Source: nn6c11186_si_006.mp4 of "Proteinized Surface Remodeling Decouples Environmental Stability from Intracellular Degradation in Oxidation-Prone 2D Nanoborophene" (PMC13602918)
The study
The authors coat borophene nanosheets with human serum albumin to make PBPH, and compare how BPH and PBPH behave outside and inside cultured human A549 lung cancer cells.

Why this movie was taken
It is part of the label-free live imaging of cells given the material (BPH or PBPH, unsure). Low-coherence holotomography (450 nm LED, 40× objective) measures refractive index in 3D; there is no fluorescent marker. Colours in the rendering are pseudocolour; no key is printed. Endogenous lipid droplets also have a high refractive index. Left: grey XY, YZ and XZ slices (scale bars 10, 25 and 25 µm). Right: large 3D rendering. The printed counter runs from 341 to 361 of 361, 11:20:00 to 12:00:00, about 2 min per time point. The viewing angle of the rendering may change.

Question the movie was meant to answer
Where is the high-refractive-index material relative to the cell, and does its distribution change with time?

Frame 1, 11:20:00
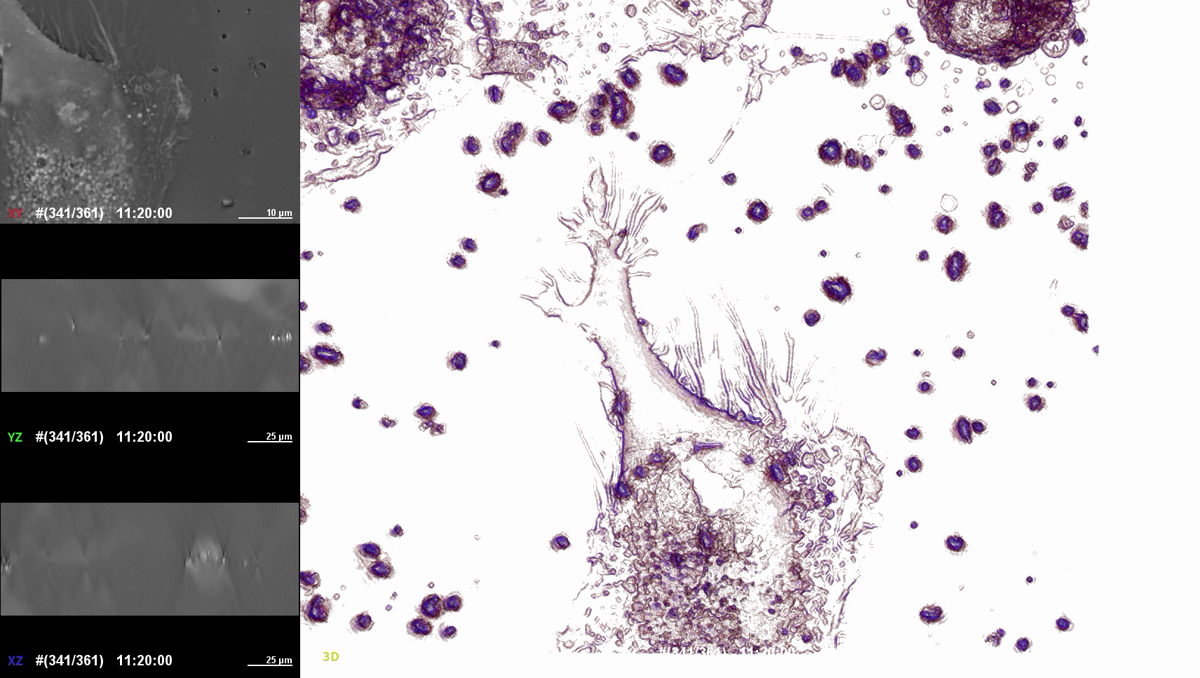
These A549 lung cancer cells, epithelial in origin, have shared the dish with borophene, bare or albumin-coated, for over eleven hours. Such cells adhere through integrins, extend actin-driven protrusions, and can engulf surface-bound particles and carry them in endosomes toward perinuclear lysosomes. An albumin coat could alter adhesion and uptake. The experiment asks where the material sits relative to the cell and whether it moves. The rendering draws borophene and lipid droplets alike, but in the XY slice the outside bodies read as dark specks and the cell's granules as bright ones, which helps to separate them there, although such contrast can flip with depth.

The central cell is well spread and polarised. It sends out a long arm ending in a splayed tuft of filopodia-like processes, and its smooth concave flank suggests a contractile actin edge strung between adhesions. The fine fibres off that flank could be filopodia or retraction fibres; a still cannot separate them. Its granular cytoplasm is packed with organelles, probably including vesicles and lipid droplets, beside the probable nucleus, where the XY slice shows one bright body, probably a nucleolus.

Most discrete dense bodies, probably borophene aggregates, lie outside on cell-free ground. A few coincide with the cell's margin and body, but this projection cannot show whether they are attached or internalised. A compact, dense neighbour at the field's edge may be rounded for division or dying.

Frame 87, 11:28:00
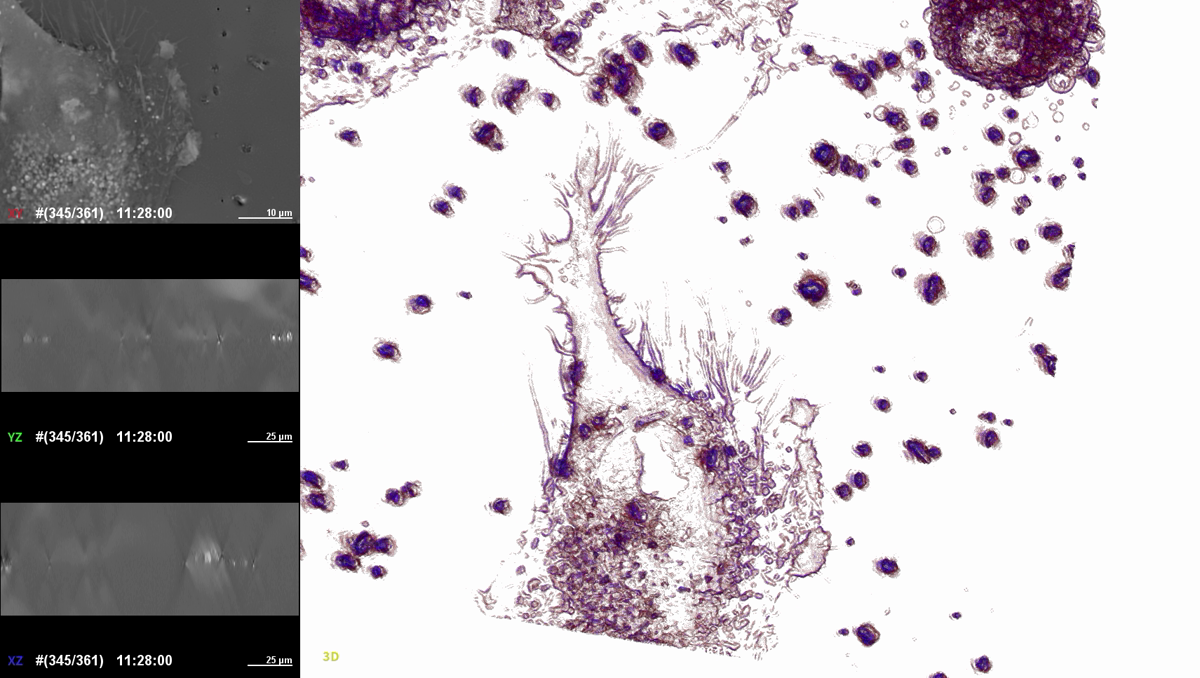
The cell is remodelling its actin-rich margin much faster than the surrounding dense material is redistributing. On the flank beyond the concave edge, away from the arm, a broad, lobed edge breaks into thick, separate folds within two to four minutes. These folds persist and change shape through 11:28, beyond a thin, sparsely granular zone. They are probably membrane ruffles, made when Arp2/3-driven actin lifts poorly anchored lamellipodium off the substrate. Ruffles can close into macropinosomes, a possible uptake route, but no fold is seen capturing a particle.

At the arm's tip, the processes rearrange into a fuller brush and the curved side branch breaks up and is replaced by shorter, ragged ones, consistent with protrusion turnover. The concave flank and its fibres largely hold, suggesting stable adhesions.

Dense bodies bordering the probable nucleus stay nearby, while a short rod among them changes orientation; it could be borophene or an organelle. Outside, most particles keep their mutual arrangement as the view tilts. A few bodies appear against the arm's straighter side and the concave-flank fibres at 11:26 and are gone at 11:28, so they probably drifted past. There is no clear net uptake.

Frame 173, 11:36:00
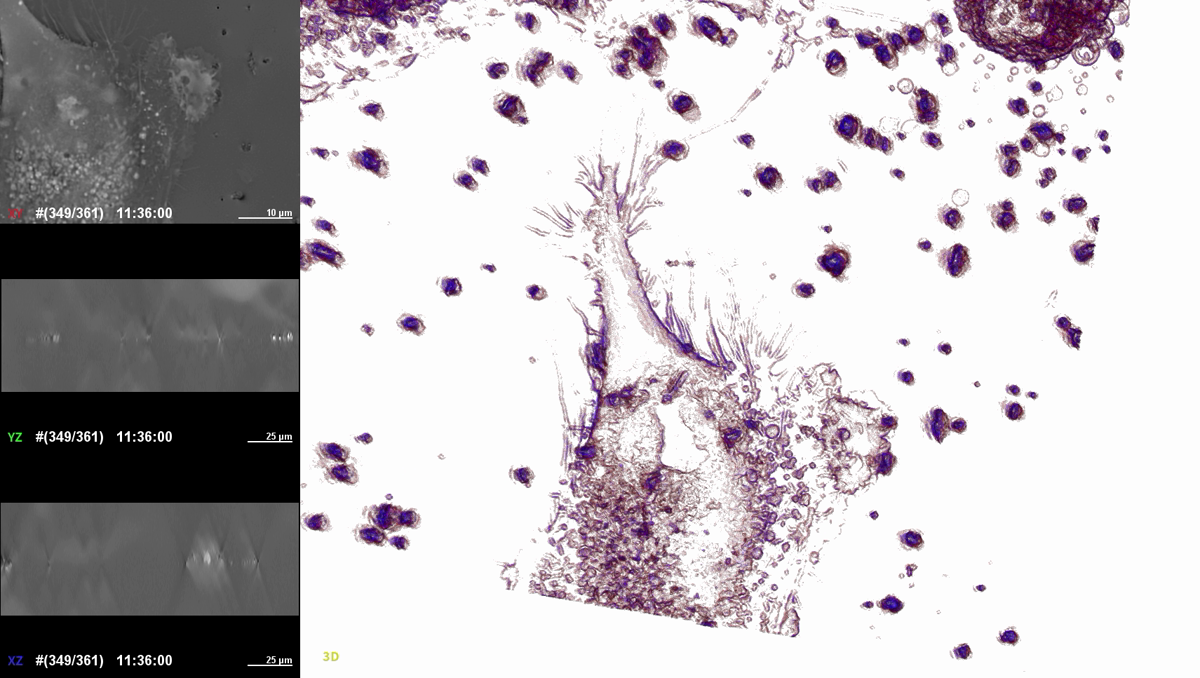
The cell has gathered its separate ruffles into one large, ring-like fold that now reaches the external material. Its margin advances about 5 µm between 11:28 and 11:36. The lobes spread and join by 11:32, then close around a clearer centre by 11:34, probably as branched actin pushes the lifted membrane outward and curls it. In the XY slice, round holes as dark as the medium open inside this dense fold at 11:34, and one about 1.5–2 µm wide is present at 11:36. They are probably fluid-filled cups or new macropinosomes, since circular ruffles can close into such vesicles (PMC4179697), but closure itself is not resolved.

The advancing rim meets dense bodies that were lying free at 11:28. Two neighbours become a single body at the rim from 11:32, so the membrane probably pushed or gathered them. This is contact, not demonstrated uptake: the bodies remain at the outer edge.

Behind the fold, elongated organelles give way to more rounded profiles, possibly vesicles. The rod beside the probable nucleus swings back and forth without leaving, suggesting confinement. A new dense body also appears at the arm's tuft by 11:34, probably drifting or settling in, as most others hold their positions.

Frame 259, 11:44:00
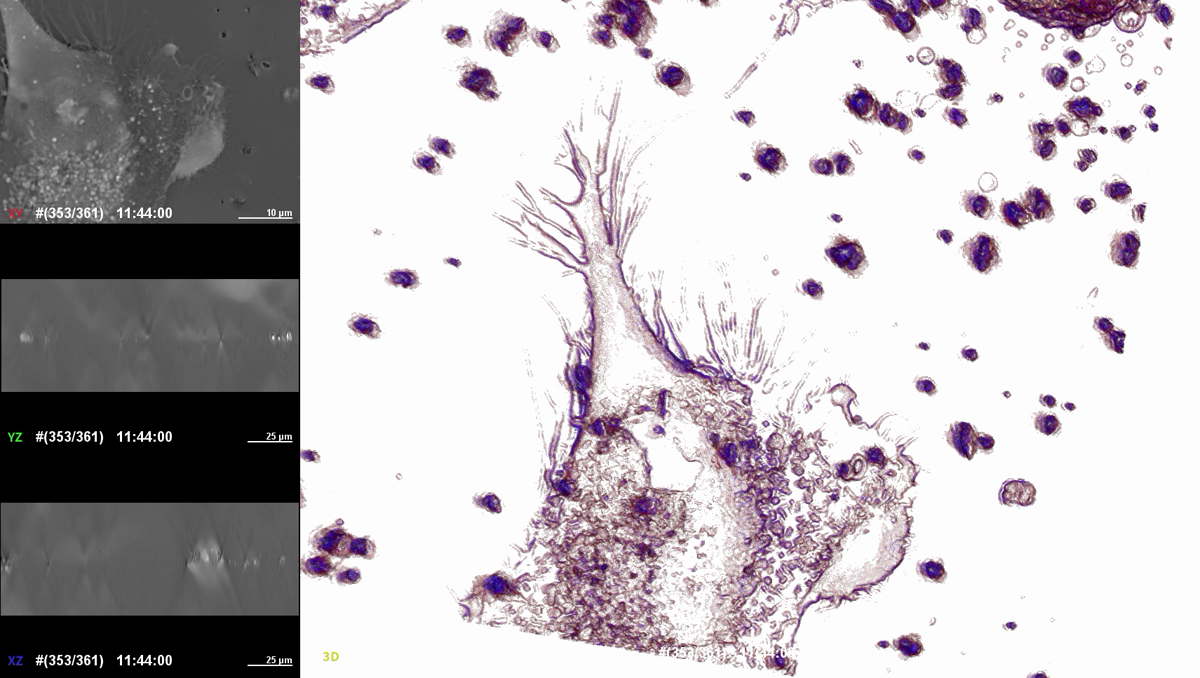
The cell's ruffling zone is travelling along its edge, replacing the ring-like fold with a smooth, dense lamella farther down the flank. The ring opens and lengthens by 11:38, a broad lobed sheet forms by 11:40, reaching about 4–5 µm beyond the 11:36 margin, and this draws back and compacts by 11:42–11:44. Actin assembly is probably spreading sideways along the margin, while contraction or folding thickens the sheet.

The two dense bodies that marked the ring's outer rim now lie inside the cell's outline. Relative to fixed aggregates, they have moved roughly 5 and 8 µm inward since 11:36, while the margin there has gained only about 2 µm. The cell has therefore carried them rearward, probably on flowing actin, either on its surface or in vesicles. One of the clear holes in the earlier ring persists as a rimmed vesicle about 2 µm wide between them. It is probably a macropinosome, but neither body can be shown to be inside one.

The arm's solid tip draws back and splits into long, branching processes, which could mix retraction fibres with new filopodia. The dense body near its tuft is gone by 11:38, so its arrival was only a passing encounter. On the opposite flank, what is probably one drifting body, seen from 11:40, reaches the cell's margin by 11:44. The rod turns again but stays put.

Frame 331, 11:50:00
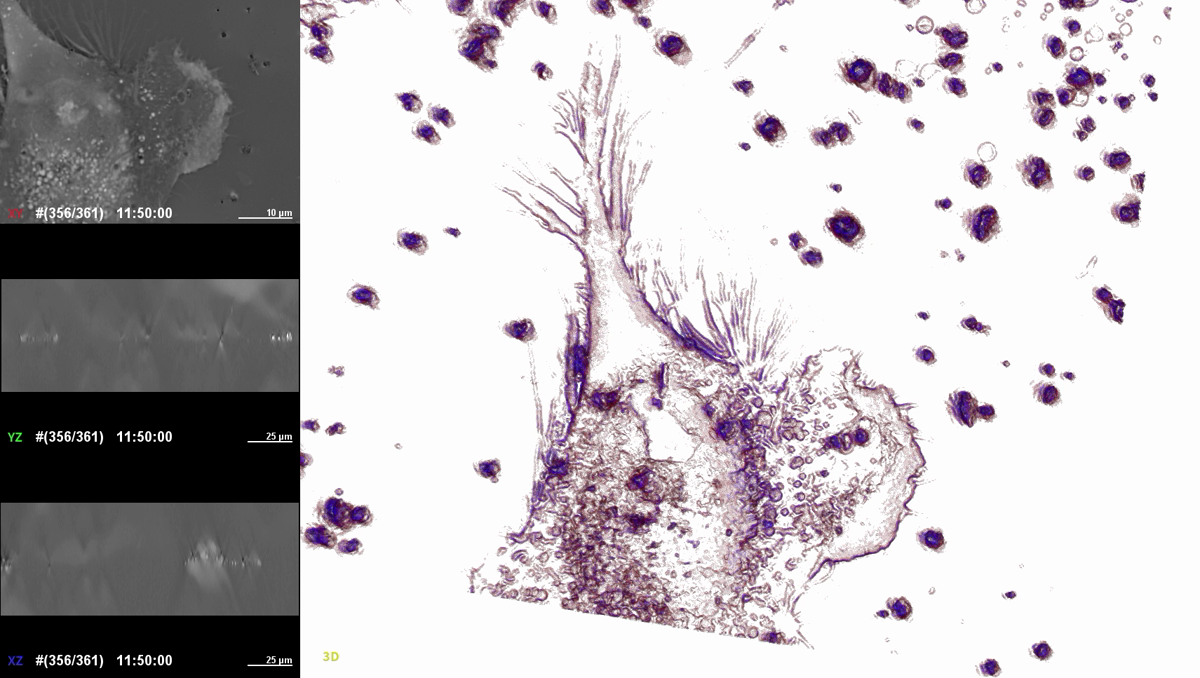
The cell now spreads its lamella back toward the concave flank, rebuilding one broad, fan-shaped leading edge where it had separate folds. The stalked knob collapses by 11:46 as a jagged rim forms. A rounded fold and curled ruffles rise there by 11:48, and by 11:50 they give way to a continuous crescent, also visible in the XY slice. Branched actin assembly has probably spread along the margin, with new adhesions perhaps letting ruffled membrane flatten into lamellipodium. Behind the rim lies a sparsely granular zone, as expected where dense actin excludes organelles.

The dense bodies enclosed earlier keep creeping inward, about 1–2 µm in six minutes, while the margin beyond them advances only about 1 µm. That speed, 0.2–0.4 µm/min, fits the slow retrograde actin flow measured in the lamella of other cells (0.05–2.5 µm/min, PMC2535565). The rimmed, clear-lumened vesicle between them moves inward with them, so whatever holds them is coupled to the cell. They could still be bound to its surface, so uptake remains unproven.

The drifting body at the opposite flank is gone by 11:46, making that contact transient. Another appears beside this flank's fibres at 11:50, but most external aggregates hold their places. The rod still remains beside the probable nucleus.

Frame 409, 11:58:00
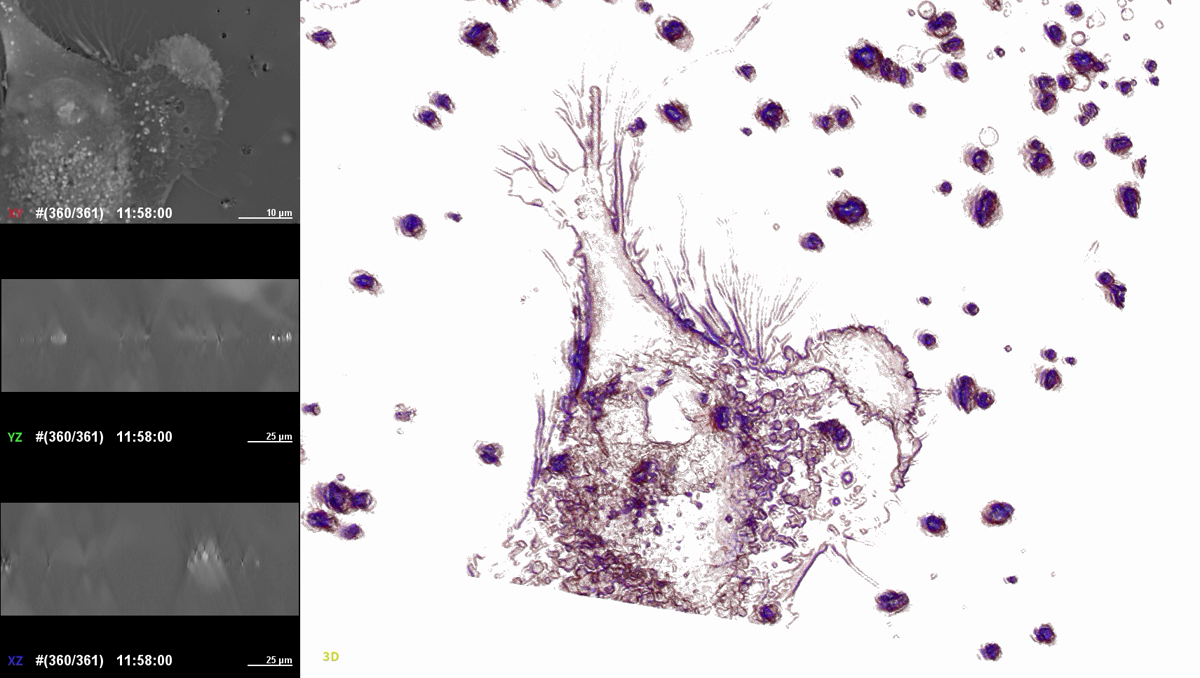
The cell has narrowed its broad leading edge to one end, pushing out a lamella beside the concave flank while the farther margin thins and pulls back. By 11:52 the dense rim is concentrated there. It spreads as a lobed sheet by 11:54, rounds into a smooth cap by 11:56 (also dense in the XY slice), and by 11:58 trails a ragged fold. Actin assembly has probably shifted again, leaving the rest of the crescent unsupported. There the outline fades and an inward-curved edge becomes a pointed corner with straight fibres, probably retraction fibres tethered to old adhesions.

The two dense bodies within the outline close the gap between them by 11:54–11:56, as the outer one moves about 3–4 µm farther inward and the inner one stays nearly still. The clear vesicle that lay between them is now masked by the bodies, then shows as a dark, rimmed profile about 2 µm wide at the outer body from 11:56. The body could be in it, on it or over it. A second, smaller clear-lumened vesicle appears in the lamella by 11:54 and persists; it touches no dense body.

Another body appears successively on the arm's neck, concave flank and fibre bases, then is gone by 11:58; if it is one particle, it probably drifted past. The rod fades by 11:58, perhaps by tilting.

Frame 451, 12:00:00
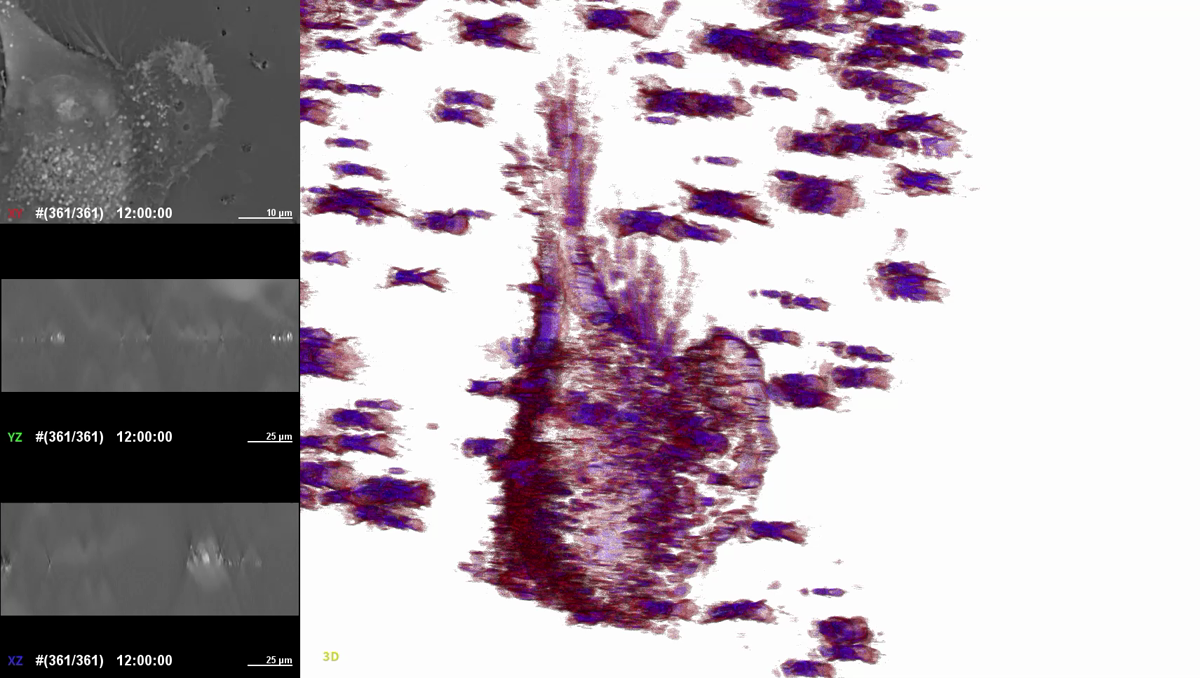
The cell is breaking up its smooth cap and restarting protrusion along the margin it had just withdrawn. By 12:00 the cap has a jagged rim with folds inside it, and the XY slice shows a patchy, spiky crescent. The pointed corner and its straight fibres give way to a ragged, folded sheet, so that retraction was brief. Actin assembly has probably resumed there, continuing the cycle of ruffling and spreading.

The two dense bodies within the outline are distinguishable again, so their merging was a reversible approach or overlap, not stable clustering. In the XY slice, a dark, rimmed, vesicle-like profile about 2 µm wide still lies at the outer one. Others now appear by the arm's neck and concave-flank fibres, probably drifting through, while most external aggregates hold their places.

The clock then stops while the rendering turns, so the apparent narrowing is not contraction. Poor axial resolution stretches every body in depth, and even this oblique view cannot separate engulfed material from material above or below the cell. Over these 40 minutes, however, the cell has met two bodies at its ruffle and carried the one best followed about 10 µm rearward. It has probably formed macropinosomes as well, but whether the bodies are inside is not demonstrated.

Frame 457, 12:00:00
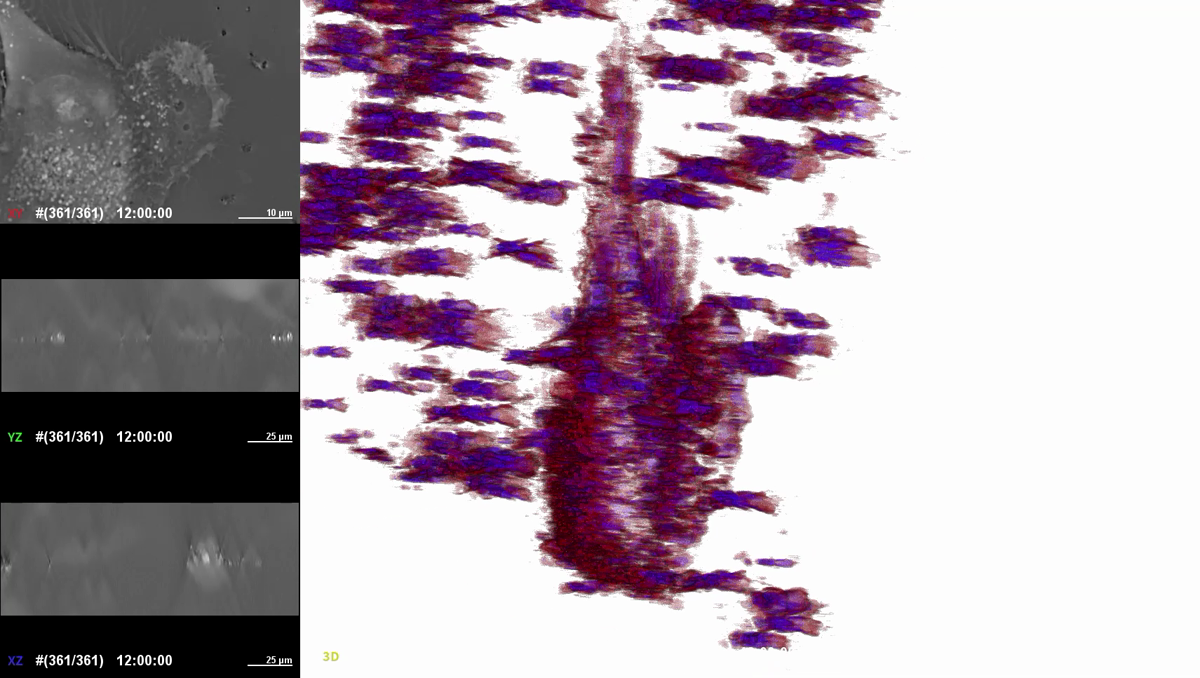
The cell and the material around it do not change here: the clock stays at 12:00:00 and the grey slices are identical, so only the viewing angle moves. Aggregates that seem to crowd together and close in on the cell's flank are being brought into line with it by the turn, and this is not new binding or uptake.

The steeper view does add some depth information. The external bodies stay separate streaks of broadly similar depth extent. In the YZ and XZ slices several compact bodies appear as bright points capped by dark cones at nearly one level, and the cell's own bright granules lie at or just above that level. Most aggregates have therefore probably settled onto the substrate the cell adheres to, which would explain why they held their places while its ruffles swept past. Sharing a level, however, does not show that they are inside: bodies overlapping the cell could still lie against or beneath its membrane, because axial blur exceeds that distance.

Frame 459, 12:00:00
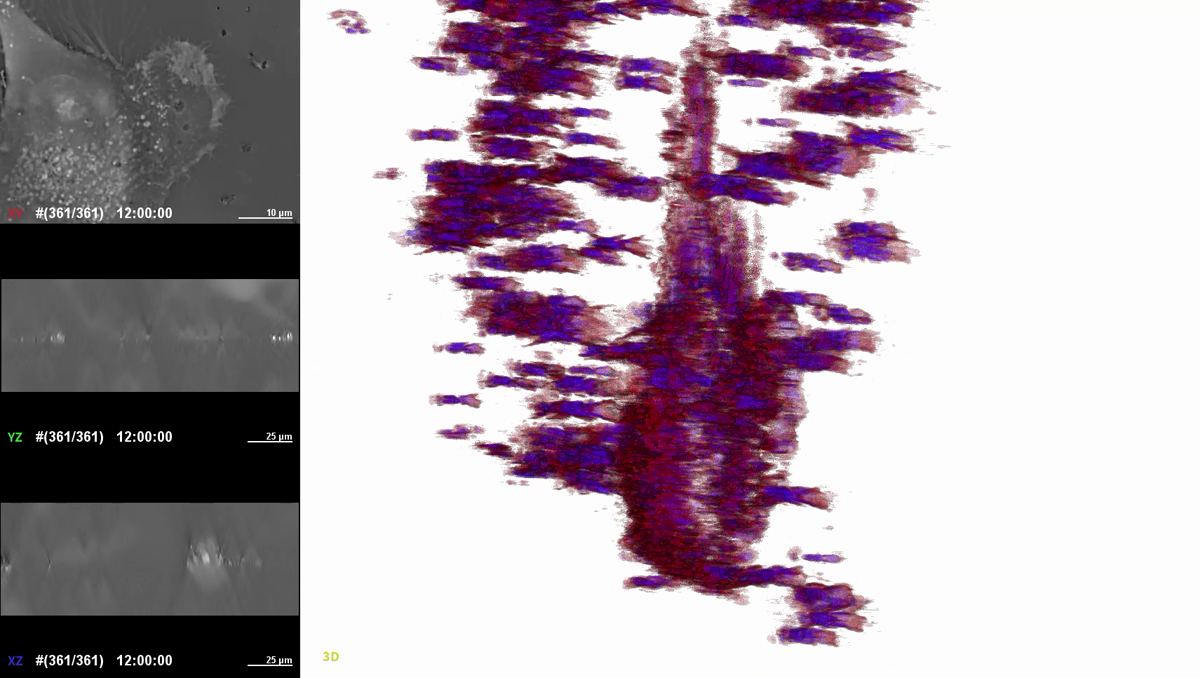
The cell and the borophene-like bodies do not change over this interval: the clock and all three slices stay fixed while the viewpoint keeps turning. The narrowing gaps between aggregates and the cell's flanks are foreshortening, so they say nothing about new adhesion, clustering or uptake.

The near side-on view does sharpen one point about depth. The cell's thin arm is a slim band, while even small isolated aggregates beside it are drawn into longer streaks along the depth direction. That is probably because compact, strongly refracting bodies leave more axial blur than a thin sheet of cytoplasm, so streak length should not be read as particle thickness or as material piled above the cell. Over the cell body, the dense signals overlap the granular cytoplasm too closely to assign any one to an endosome, a lipid droplet or the outer surface. Uptake therefore remains undemonstrated.

